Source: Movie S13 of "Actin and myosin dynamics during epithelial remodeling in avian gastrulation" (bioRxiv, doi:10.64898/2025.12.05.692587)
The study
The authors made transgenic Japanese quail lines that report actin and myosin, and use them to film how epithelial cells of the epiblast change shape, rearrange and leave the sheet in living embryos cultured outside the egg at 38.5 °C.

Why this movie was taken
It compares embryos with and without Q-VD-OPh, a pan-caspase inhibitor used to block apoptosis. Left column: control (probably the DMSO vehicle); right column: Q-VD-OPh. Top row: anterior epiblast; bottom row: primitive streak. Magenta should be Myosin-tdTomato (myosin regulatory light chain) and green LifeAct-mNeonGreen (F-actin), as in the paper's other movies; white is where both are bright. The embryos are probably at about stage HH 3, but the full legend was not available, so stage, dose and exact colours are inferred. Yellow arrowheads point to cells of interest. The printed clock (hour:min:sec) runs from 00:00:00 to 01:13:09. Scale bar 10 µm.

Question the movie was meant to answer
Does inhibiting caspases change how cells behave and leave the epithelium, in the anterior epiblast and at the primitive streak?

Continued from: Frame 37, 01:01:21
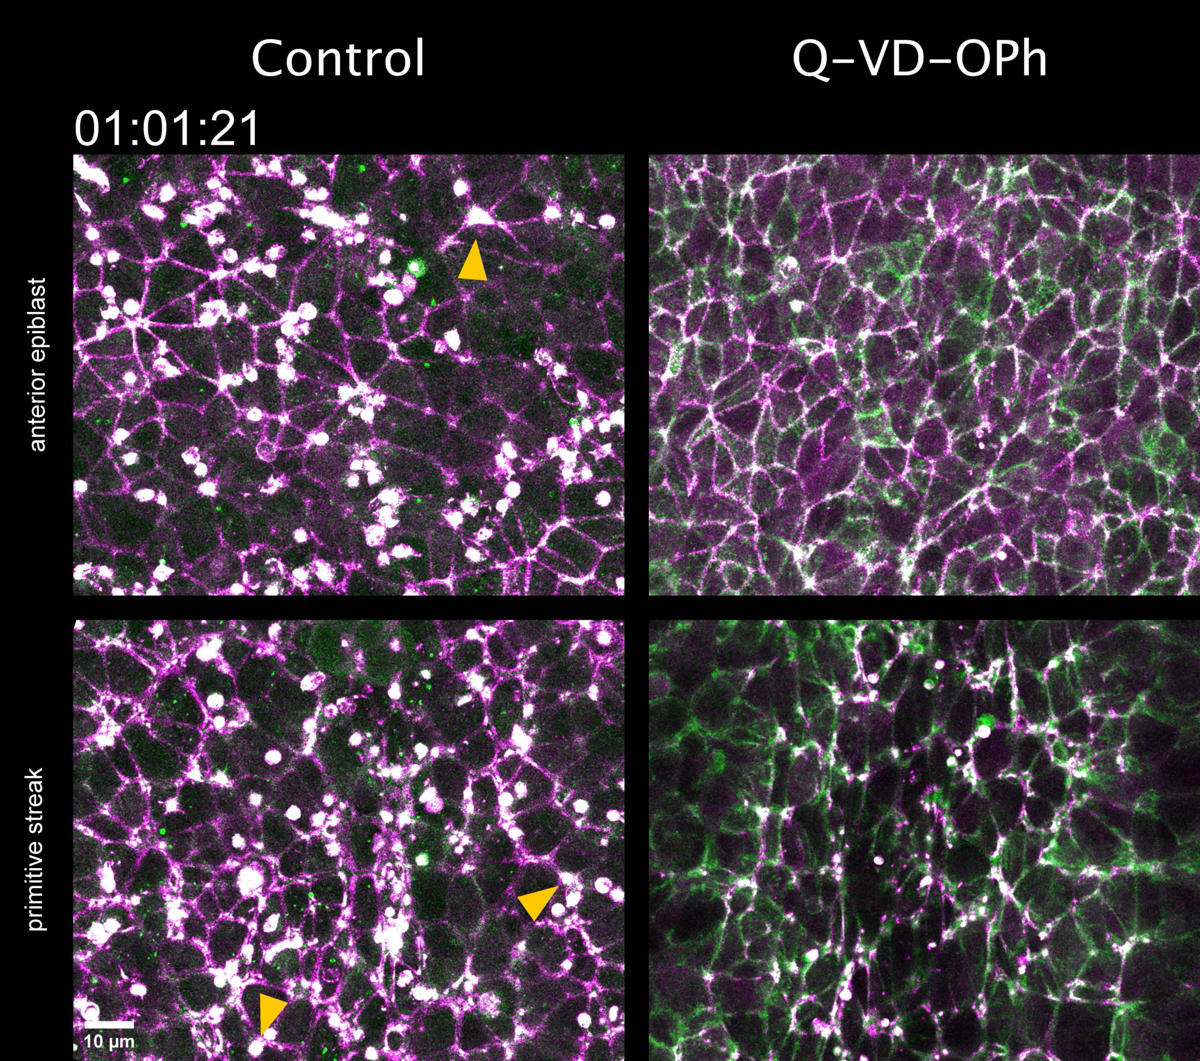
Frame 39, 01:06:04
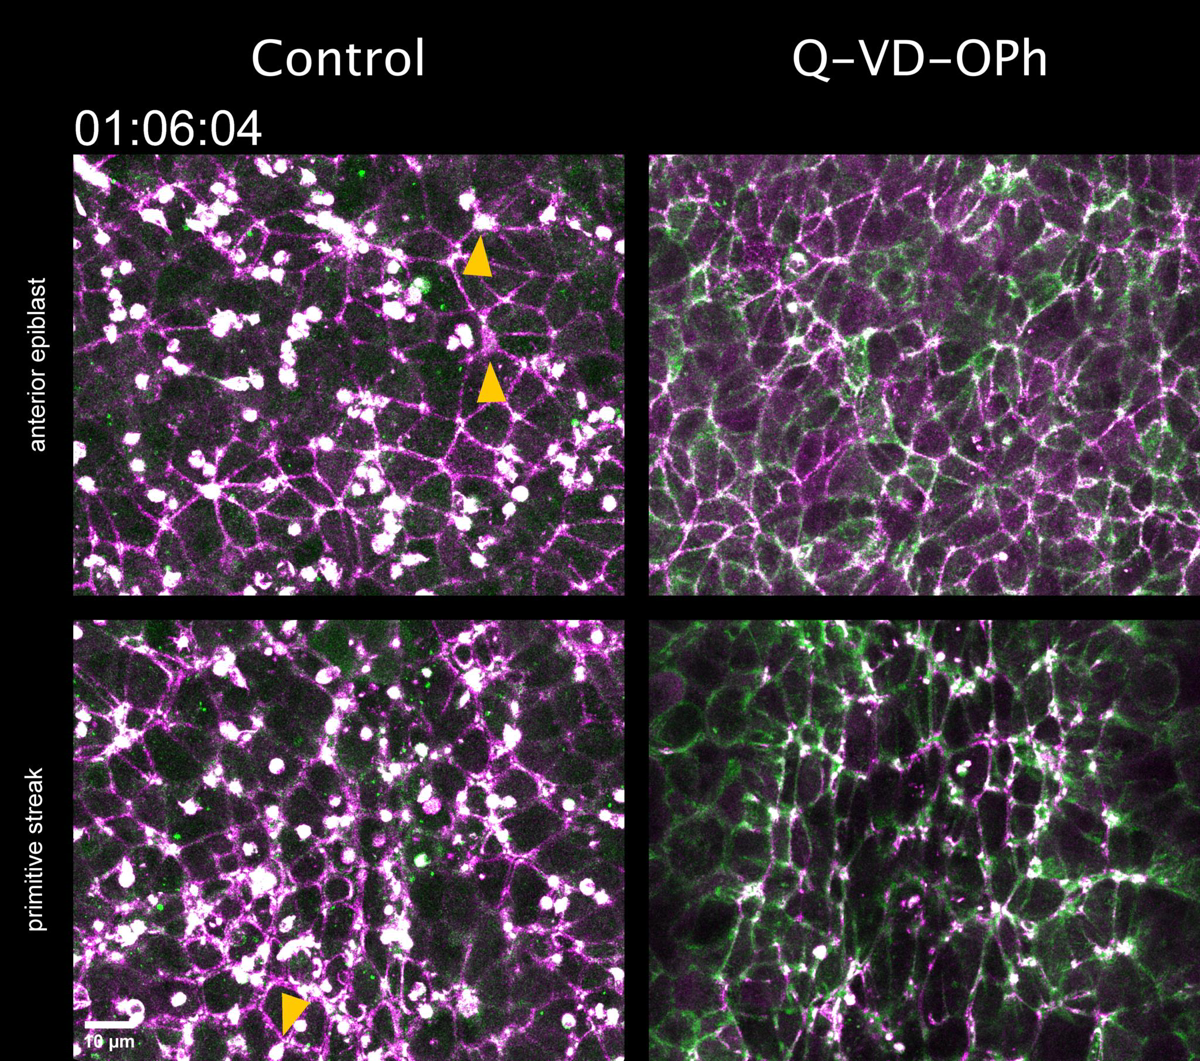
Control anterior cells again show both early and late stages of departure. The upper arrowed cell has tightened from a broad, angular actomyosin focus into a compact body within about two minutes, and junctions still run into it. The rounded body beside it is the remains of a cell that collapsed about 26 minutes earlier, so two departures now lie side by side. Below, a newly marked cell has a small apex filled with myosin-rich haze, with junctions running into it. Myosin is therefore probably contracting across the apex as well as around its rim, though this cell has not yet closed. An unmarked rosette has held for over two minutes; the one I noted earlier faded with its surroundings, so lost focus may explain that.

Beside the control streak, the lower marked site keeps its compact bodies, while the midline column has thinned, consistent with a bout ending.

Under Q-VD-OPh, anterior junctions converge on a myosin-rich patch without collapsing. Streak midline cells show a network of small apices joined at bright vertices, rather than long rows. This appeared within about two minutes as cells farther out took on rounded outlines, so focal depth probably contributes; single-cell ingression remains unresolved.

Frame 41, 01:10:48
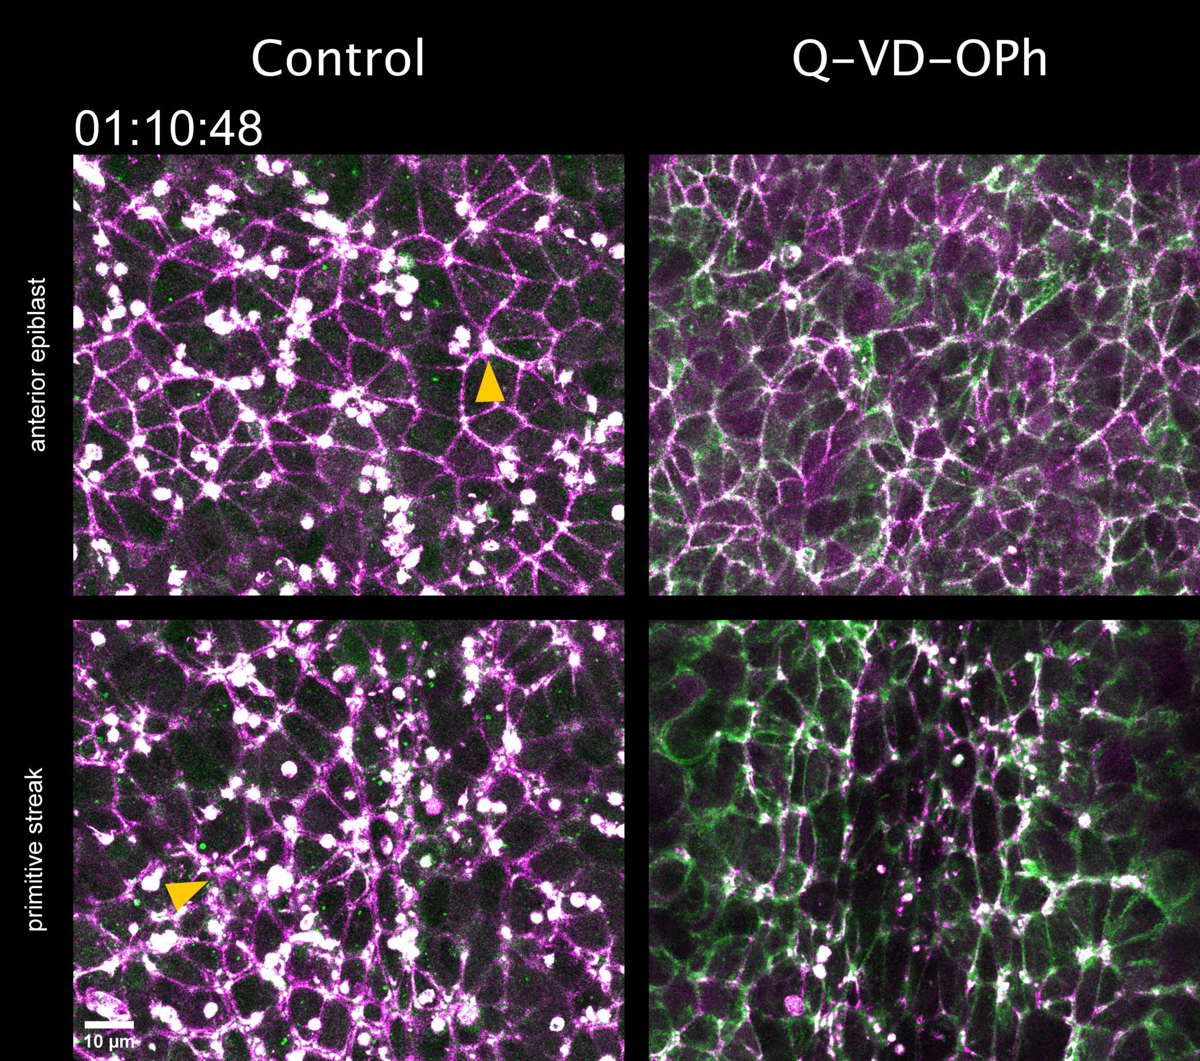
The control anterior cell I left with myosin-rich haze across its apex has now closed: within about two minutes the haze condensed into a compact actomyosin spot, which now anchors several junctions. This supports contraction across the apex as well as around its rim. The upper cell's compact body still anchors straight junctions, alongside the older body of its neighbour, so surrounding cells probably keep the sheet sealed. Mid-field, junctions now radiate from an older debris cluster, but borders sharpened across that whole area, so focus helps reveal them.

Beside the control streak, the newly marked cell shows only faint haze and scattered puncta, with no collapse yet.

Under Q-VD-OPh, the anterior sheet stays cohesive with few bodies. To one side of the streak, junctions converge on an actomyosin-rich star without visible fragmentation, again suggesting convergence without caspases. Midline cells again show narrow, elongated apices between long junction rows, so the small-apex network was transient or largely a focal-depth effect. A rounded, myosin-rich body is now conspicuous near the rows, but I cannot trace it to an ingressing cell.

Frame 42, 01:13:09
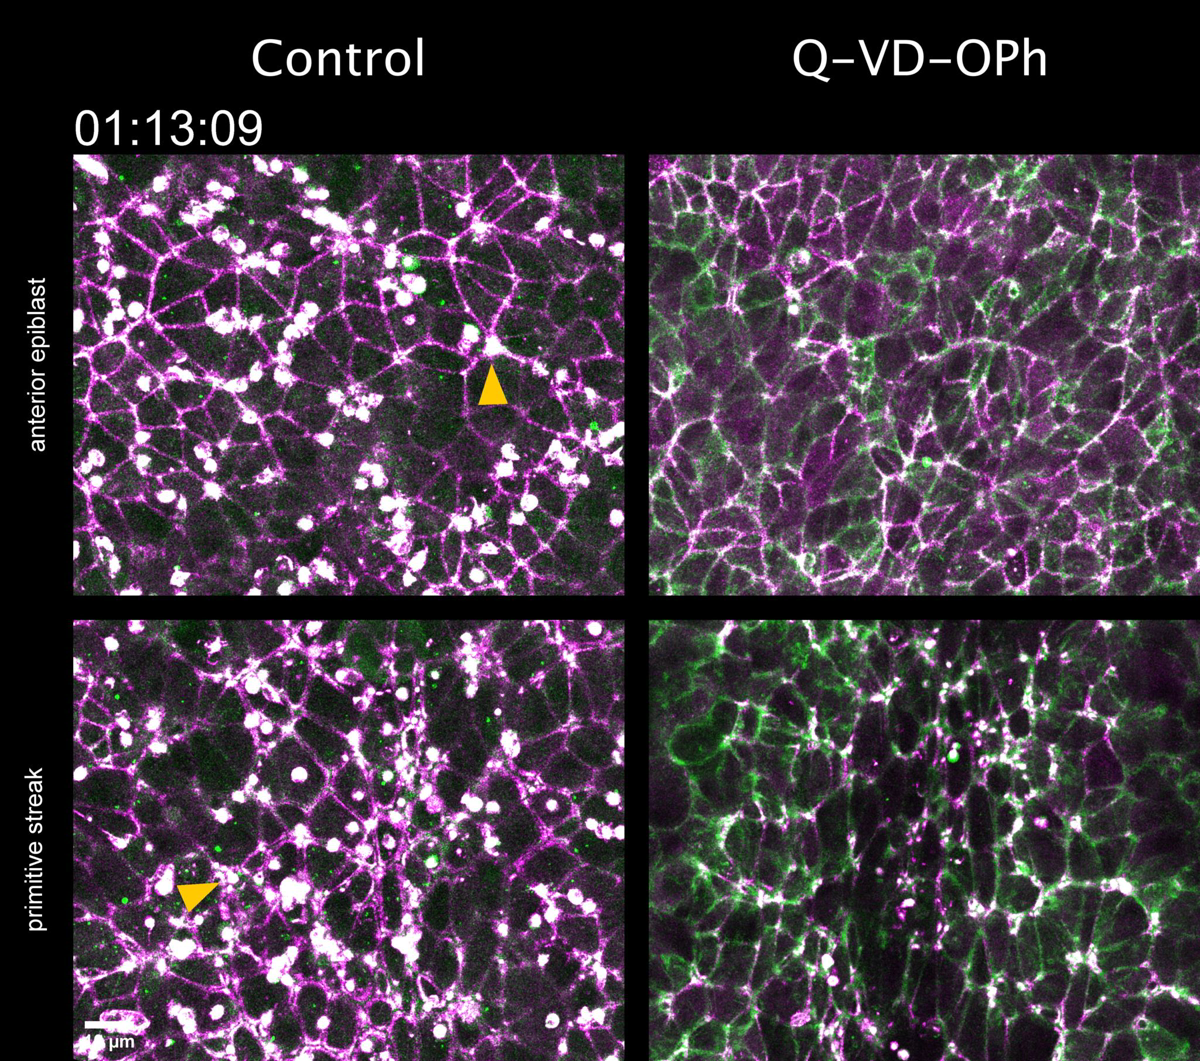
The last marked control anterior cell has tightened further: the compact spot left by its closing apex has grown into a larger, dense actomyosin focus that still anchors several junctions. Beside the control streak, the marked cell has gone from faint haze and puncta to a cluster of bright granules and small bodies within about two minutes, probably early collapse or blebbing. The mid-field junctions that seemed to radiate from older debris have faded with their surroundings, so that was largely focus.

Under Q-VD-OPh, the anterior sheet ends cohesive, with a small LifeAct-rich ring but no collapse. Beside its streak, the star persists as a compact clump, while midline cells keep narrow apices with bodies among them.

Over 73 minutes, control cells repeatedly collapsed into dense bodies that stayed, and such bodies rose from about 70 to nearly 100 anteriorly and from about 40 to 90 at the streak, where inflow also concentrates them. Treated tissues showed no such rise and no clear collapse. Yet treated streak cells kept converging on the midline, at least as strongly as in the control, without crowding to match. This suggests that caspases drive the collapsing departures, while streak cells probably continue to leave the surface without normal caspase activity; I followed no single cell through.

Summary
The epiblast is an epithelium held together by apical junctions carrying F-actin and myosin II. Cells leave by closing their apices while neighbours keep the sheet sealed. In the control anterior epiblast, departures recurred throughout. Junctions converged on the first marked cell by 00:04:43, and others collapsed into dense actomyosin foci at 00:28:19, nearly in step at 00:47:12, and again at 01:10:48–01:13:09. Collapse usually took two to five minutes and left one compact body that stayed: one formed at 00:28:19 was still present at 01:10:48. Apparent clusters were mostly older remains alongside. This fits apoptotic extrusion. Cells beside the control streak behaved similarly (00:21:14, 00:51:55). Bodies rose from about 70 to nearly 100 anteriorly and from 40 to 90 at the streak, where converging flow also gathers them.

Under Q-VD-OPh, the anterior sheet stayed cohesive with about 4–14 bodies and no rise. Junctions sometimes converged there (00:51:55), but I saw no clear collapse into a lasting body. At both streaks, cells on either side flowed toward the midline all movie long; flanks about 88 µm apart approached each other at roughly 1.3 µm/min in the control and 1.8 µm/min under inhibitor. I could not follow any cell through ingression in either embryo.

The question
The movie answers this partly. In the anterior epiblast, caspase inhibition probably suppresses apoptotic collapse: control cells repeatedly do this (00:25:57–00:28:19, 00:59:00–01:01:21), while the treated sheet holds few bodies at every time shown. That difference exists at 00:00:00, so the inhibitor probably acted before filming, or the embryos differed. Transient stars (00:51:55–00:56:38) suggest that junction convergence itself does not need caspases.

At the streak, collapses beside the midline also appear reduced, yet convergence continues. Inflow shrank transverse spacing to about a third in the control and a fifth under inhibitor, with little stretch along the streak and no matching rise in cell outlines. Cells are therefore probably leaving the surface at the midline in both, which fits caspase-independent ingression. Depth views, cell tracking and replicate embryos are needed, since cells could also fold out of focus.

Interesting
1. Actomyosin haze filled some control apices before collapse (00:25:57, 01:06:04–01:10:48). A contractile network across the apex may help close dying cells; in other cells caspase-cleaved ROCK1 is needed for forceful apoptotic contraction [PMC8087448], but in the fly notum constriction starts with microtubule loss, without actomyosin changes [PMC9233712]. I am moderately sure of the order, though focus interferes. A live caspase reporter with fast z-stacks, plus ROCK inhibition and a microtubule marker, would show which comes first.

2. Individual bodies lasted at least 33 and 42 minutes after two marked collapses (from 00:40:07 and 00:28:19). Clearance is slower than production, or the remains sit outside the sheet, beyond phagocytic neighbours. Confidence is high for persistence, low for the cause. Depth imaging and phagosome markers would reveal location and uptake.

3. Small myosin-rich bodies persisted along the treated streak midline (00:00:00, 00:21:14, 01:13:09). The study's Movie S4 shows membrane blebbing at constricting streak cells, so ingressing cells may shed apical blebs without caspases, but midbodies or residual apoptosis are possible. I am fairly sure they exist, unsure of their origin. Membrane labelling with cleaved-caspase-3 and midbody staining would separate these.

